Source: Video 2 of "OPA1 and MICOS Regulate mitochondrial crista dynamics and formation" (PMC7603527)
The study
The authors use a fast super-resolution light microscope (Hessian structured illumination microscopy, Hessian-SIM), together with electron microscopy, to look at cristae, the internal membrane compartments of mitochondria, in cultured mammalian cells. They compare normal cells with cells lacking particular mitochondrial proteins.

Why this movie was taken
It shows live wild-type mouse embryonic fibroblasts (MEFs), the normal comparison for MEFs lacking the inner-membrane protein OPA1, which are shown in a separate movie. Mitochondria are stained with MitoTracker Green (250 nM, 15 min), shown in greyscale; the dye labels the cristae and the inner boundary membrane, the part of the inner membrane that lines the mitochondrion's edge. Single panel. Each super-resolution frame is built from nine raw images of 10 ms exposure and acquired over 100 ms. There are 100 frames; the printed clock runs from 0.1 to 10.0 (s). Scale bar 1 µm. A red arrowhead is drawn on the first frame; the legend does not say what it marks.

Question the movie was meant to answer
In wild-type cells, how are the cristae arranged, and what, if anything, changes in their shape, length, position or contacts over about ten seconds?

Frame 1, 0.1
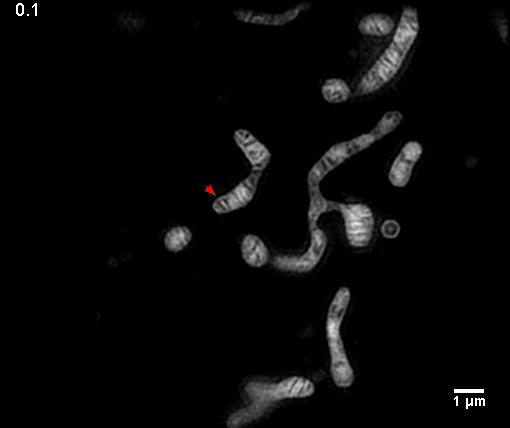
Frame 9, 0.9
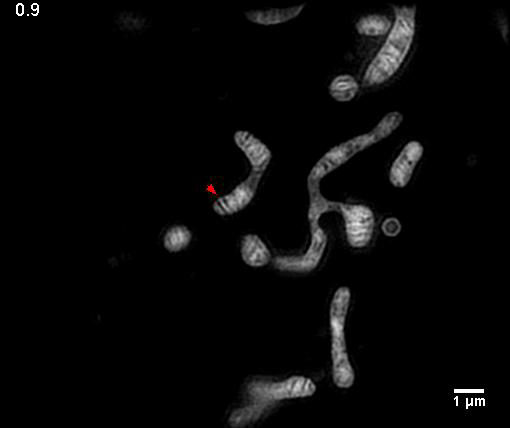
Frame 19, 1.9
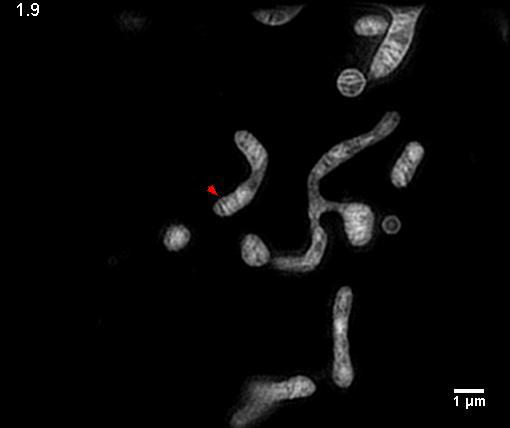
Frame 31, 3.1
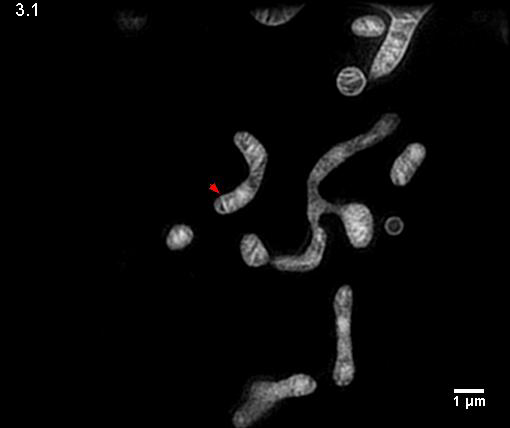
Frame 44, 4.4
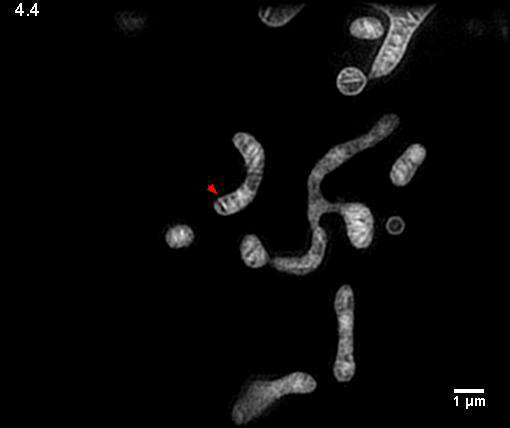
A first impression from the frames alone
Round mitochondrion and rod become one continuous outline as a thin bridge widens into a broad neck within about six seconds. Seen: at the start the round body and the rod tip are separated or barely touching. The rod tip withdraws and blunts while the round body travels toward it. A faint bridge is visible from about frame 37 and widens steadily, so the body is pear-shaped by frame 70 and a club-like end of the rod by frame 100. Established: outer-membrane fusion comes before OPA1-dependent inner-membrane fusion, and beaded (pearled) tubules can relax back to a smooth tube. Inference: this is either fusion caught as its neck expands, or de-pearling of a bulb that was always tethered by a tube too thin or out of focus to see. A smoothly opening neck bounded by labelled inner membrane would be an uncommon direct view of either.

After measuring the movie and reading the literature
Round mitochondrion joins a neighbour through widening neck
In one normal mouse cell, one round mitochondrion and the tip of a nearby rod-shaped one go from looking separate to sharing one outline within about six seconds; such events have been filmed before, and this movie cannot tell a new fusion from the reopening of a link too thin to see.

The event is real, but it is one event in one field of one movie. At the start a round mitochondrion lies about half a micrometre from the visible tip of a thick rod. Over two seconds the rod tip retreats up and right while the round body moves mostly right, and the gap narrows to about 0.3 µm. From frame 36 the signal between them rises above its earlier level. By about frame 50 a narrow neck is plain, and by frame 100 it is about 0.5 µm wide and the bulb is a club-like end of the rod. As the neck opens the bulb's fitted diameter falls from about 0.97 to 0.80 µm. Neither of two comparison pairs in the field opens a lasting neck, although one came close enough to the rod to read 66 for a moment. The bulb's rim contrast is steady during the opening, so refocusing of the bulb does not explain it; the bulb did come into focus during the first three seconds.

What the event means was not tested. Matrix mixing, outer-membrane continuity and height cannot be measured with one dye in one plane. I looked for a tether in frames 1-35 and found only a faint ridge no brighter than the gap between unjoined pairs. An in-focus tube like the visible thin one in this field should have been seen. Even so, I put a pre-existing thin link that relaxed open (45%) level with new fusion (42%), because the bulb and rod tip moved and stopped together before any bridge was visible, while 14 of 14 other tracks moved under 0.2 µm. That coupling is loose: the directions differ and the bulb moved further than the tip. Overlap at different heights is less likely, given the concave neck and change of shape. Bulb brightening was rejected as evidence of mixing because an unrelated bulb brightened too.

The reader's claim that this is an uncommon view does not hold up well. The source paper does not mention this event, and its figure for this experiment, Fig 4, does not show it. But it shows the same kind in HeLa (Fig S4A, one second) and COS7 (Fig 2B, about five seconds), and calls it fusion. The nearest other paper opened, PMC7382495, plots width at a fusion point growing from about 0.3 to 0.8 µm. Reversible pearling is also described. In four other movies there was no measured repeat and one loose, reversible contact by eye. What is left is one finely sampled example in a wild-type fibroblast, and a caution that apparent fusion may be a reopened constriction. The test would be a photoactivated matrix marker in one partner, an outer-membrane marker and z-stacks.

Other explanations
1. New fusion with an expanding neck, about 42%. For: no link above background in frames 1-35, then a rise from 36-40; the gap closes first; the paper shows similar events and calls them fusion. Against: co-motion before any visible bridge. No matrix or outer-membrane marker, so untested. Outer-membrane fusion with an unresolved inner septum is included here.
2. Overlap or tilt, the neck only coming into focus, about 10%. For: the bulb comes into focus during frames 1-31 and the rod tip is dim and blurred early; fitted bulb diameter also grew during that refocusing, so diameter is partly focus-dependent. Against: rim contrast is steady while the neck opens; concave neck sides, pear shape and no resolved wall late. No z-stack.
3. Reconstruction artefact or display scaling, about 3%. For: overall brightness drifts up. Against: sustained rise over 50+ frames, not seen in 2 of 2 control pairs.

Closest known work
Nearest opened: PMC7382495 (text and legend read, Fig 4g not viewed). STED of inner membrane in HeLa; plots width at the fusion point growing from about 0.3 to 0.8 µm over 51 points at 3 s. Same measurement; differs in cell, dye and a far slower time scale.
PMC7603527 (source, opened): same dye and microscope; Figs S4A and 2B show two mitochondria becoming one outline in 1-5 s. Differs: HeLa/COS7, called fusion, no width curve.
PMC13627768 (opened at passages; 2026 review): pearling is fast and often reversible, and contour continuity does not prove continuity of both membranes. Same rival explanation; differs in concerning periodic beads along tubules.
PMC10691360 (opened at passages): fast SIM under photo-oxidative stress; fission, tubular prolongations and crista fusion, no neck opening in the passages read.
PMC3359327 and PMC10998583 (search results only): paired fission-fusion events in HeLa and MEFs; thin-tail fission.
Left as new: one wild-type MEF example with a 0.1 s width time course, of uncertain mechanism.

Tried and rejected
Width at half-maximum is unusable before about f13 because the gap is only halo. The averaged-frame search for a tether in frames 1-35 gave a faint ridge indistinguishable from background. Control tracking first failed (an error in a check after an implausible oval track; wrong coordinates for the lower pair giving 0); the pair was redone in a check. Rising bulb brightness (core about 88 to 110) was rejected as evidence of mixing: the separate lower bulb brightens too (116 to 139) and so does the whole frame (7.99 to 9.08). Fading of crista contrast in the bulb near f70 (CV 0.35 to 0.16) was not used because it partly recovers. Not run: frame-by-frame correlation of bulb and tip steps, and a simulated tether for a detection limit.

